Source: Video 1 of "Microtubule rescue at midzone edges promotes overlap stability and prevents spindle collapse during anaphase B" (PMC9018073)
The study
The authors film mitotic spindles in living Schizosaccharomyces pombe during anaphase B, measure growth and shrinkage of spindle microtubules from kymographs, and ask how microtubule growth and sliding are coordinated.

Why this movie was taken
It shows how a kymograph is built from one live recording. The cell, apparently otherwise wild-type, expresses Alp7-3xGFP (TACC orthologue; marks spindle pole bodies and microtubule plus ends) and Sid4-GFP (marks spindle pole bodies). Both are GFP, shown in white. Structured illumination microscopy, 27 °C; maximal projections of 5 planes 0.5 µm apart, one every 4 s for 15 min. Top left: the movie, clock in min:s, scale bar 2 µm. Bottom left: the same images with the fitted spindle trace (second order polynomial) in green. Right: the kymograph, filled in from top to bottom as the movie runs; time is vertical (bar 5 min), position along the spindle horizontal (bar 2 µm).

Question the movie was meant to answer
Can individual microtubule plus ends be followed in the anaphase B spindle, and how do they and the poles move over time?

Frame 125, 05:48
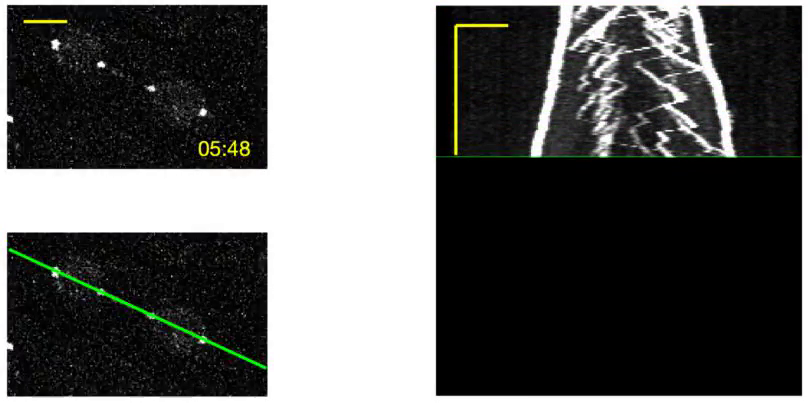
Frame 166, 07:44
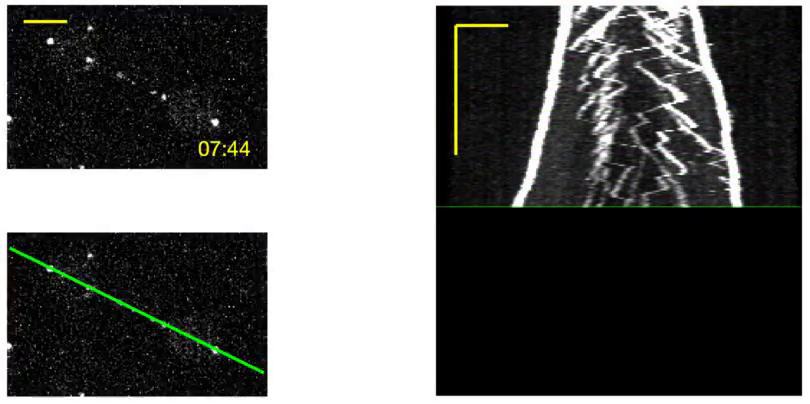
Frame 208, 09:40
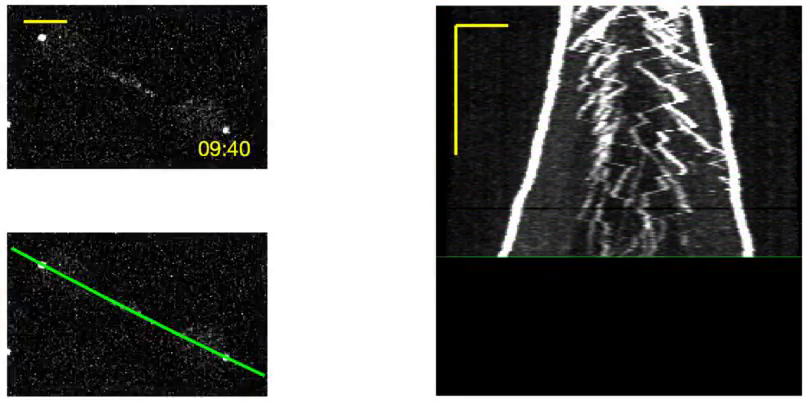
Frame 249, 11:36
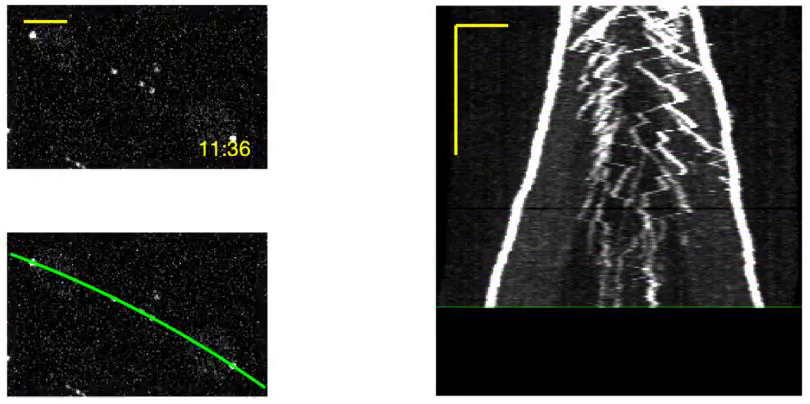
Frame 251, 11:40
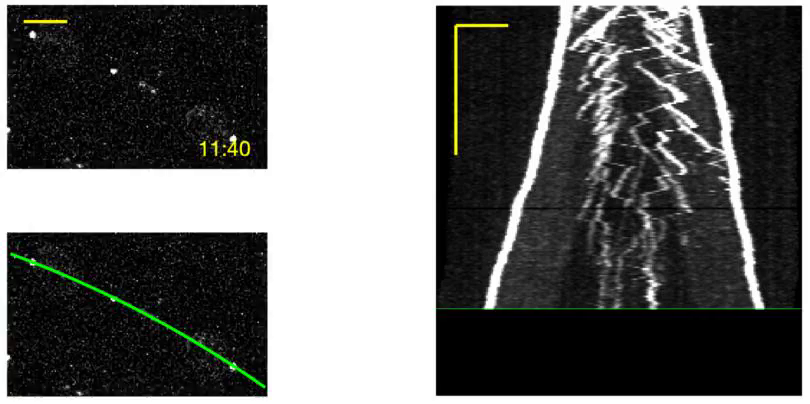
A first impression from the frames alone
Plus ends slow and stop entering the nuclear clouds as these separate. Before about 06:00, plus-end tracks run close to or up to a pole. As a dim gap opens between the clouds, the tracks slow and almost all stay inside the gap, with one punctum sitting at a cloud border near 08:50-09:20. Inference: growth may depend on where an end lies, being slower in a membrane bridge than in nucleoplasm, which would set growth near the sliding rate without direct feedback. A cell-cycle timed loss of Alp14/Alp7 activity would look the same in this movie, because time and place change together.

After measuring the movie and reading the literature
Spindle fibres grow slower in the nuclear bridge
In this one dividing yeast cell the growing tips of spindle fibres slow and stop reaching the two new nuclei after a gap opens between them; that position in the membrane bridge is the cause comes from the source paper, not from this movie.

During closed mitosis the fission yeast nucleus pinches into a dumbbell, leaving two daughter nuclei joined by a thin membrane bridge around the spindle. Here the nuclei appear as two dim clouds. The first reader saw plus ends slow and stop entering the clouds as a gap opened, and suggested that growth depends on where the end lies.

What cannot be decided here comes first. The movie has no membrane marker and no bridge-less cell, and my own test of place against time came out null. Sorted by start position, growth in clouds averages 1.40 um/min (n=4) and in the gap about 1.0 (n=13-14), p=0.20-0.23; only time is resolved. None of 3 tracks that cross the border speeds up in the cloud, and several left-side tracks run against the idea.

The observation itself is largely right in this one cell, but mistimed. Cloud signal beside the spindle shows the gap opening near 2.5 min; at 06:00 it is about 3.5 um wide. Ends keep entering the nuclei for some minutes, one running to the pole area at about 5.6 min. The share of puncta inside a cloud then falls from 0.89 to 0.13 and, after 9.6 min, to zero for over two minutes. Growth slows with time. In favour of place, all 5 simultaneous inside/gap pairs have the inside end faster, but they rest on 3 inside tracks, all on one side.

The source paper settles the cause better. Video 1 is the movie behind Fig. 1C, and Fig. 3 is titled with this finding. With the membrane labelled, growth is 1.54 um/min before the dumbbell, 1.37 outside the bridge and 0.66 inside. Cells that form no dumbbell keep fast growth, les1 deletion weakens the slowing, and in slow klp9 mutants growth follows position rather than time. The authors argue for spatial cues over a timer.

The reader's further step, that slowing matches growth to sliding, is not upheld. Pole separation is steady while growth falls, and the paper reports that abolishing the slowing does not harm spindles; rescue at midzone edges coordinates them. I infer that this rescue position, with nuclei moving away, explains why ends stop reaching the nuclei.

So the finding is real, its main guess matches a published headline result, and nothing established here is new. Why the bridge slows growth is raised by the authors and cannot be tested in this movie.

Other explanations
1) Cell-cycle timer (loss of Alp14/Alp7 activity). For: in this cell time is the only resolved predictor, and crossers do not recover speed in the cloud. Against: 5 of 5 simultaneous pairs differ by place; in the paper 'outside' events slow only 13% against 60% inside, bridge-less cells stay fast, klp9 deletion separates time from distance. About 8% as main cause; a minor share is likely. 2) Distance from pole or midzone (Ase1), not membrane. For: the two distances are interchangeable (R2 0.91-0.94); ase1 deletion blunts the slowing. Against: fast growth without a dumbbell; changing Ase1 up, or Ase1 or Cls1 down, leaves the shape of the decline. About 7% as an alternative, though Ase1 contributes. 3) Tubulin shortage, bridge proteins or membrane contact: sub-mechanisms, left open by the paper, untested here. 4) Artefact: bleaching, overlapping tracks, hand-seeded tracing. Faint late ends in clouds could be missed, and track choice could bias speeds, but bridge puncta stay visible while cloud puncta fall to zero and the paper's GFP-Mal3 marker shows the same slowing. Under 3%.

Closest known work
PMC9018073 (source, opened): the same finding, with the membrane marked and the bridge-prevention test the reader asked for. Left as new: nothing established. Not met in what I read: Alp14 measured per end. PMC8205488 (opened, keyword passages): nearest other paper; Klp9 regulates microtubule growth in anaphase B monopolar spindles. Same organism and growth-sliding question; differs in measuring bundle growth, with no sorting by bridge position in the passages seen; the source reports no noticeable Klp9 effect on growth speed. PMC6391065 (not opened; search abstract only): Klp9 and cell-size-dependent elongation speed.

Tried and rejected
On-axis cloud border fits: puncta made them jump between 5 and 10 min, replaced by off-axis bands. Left border fits after about 12 min unreliable, unused for speed. Separating place from time in this cell: tried by mean position, by start position with border shifts, by simultaneous pairs and by border crossings; only the pairs favour place. My earlier account left out the contrary left-side tracks L3, L4, L10; they are now reported. The reader's onset of about 06:00 for the gap was rejected.

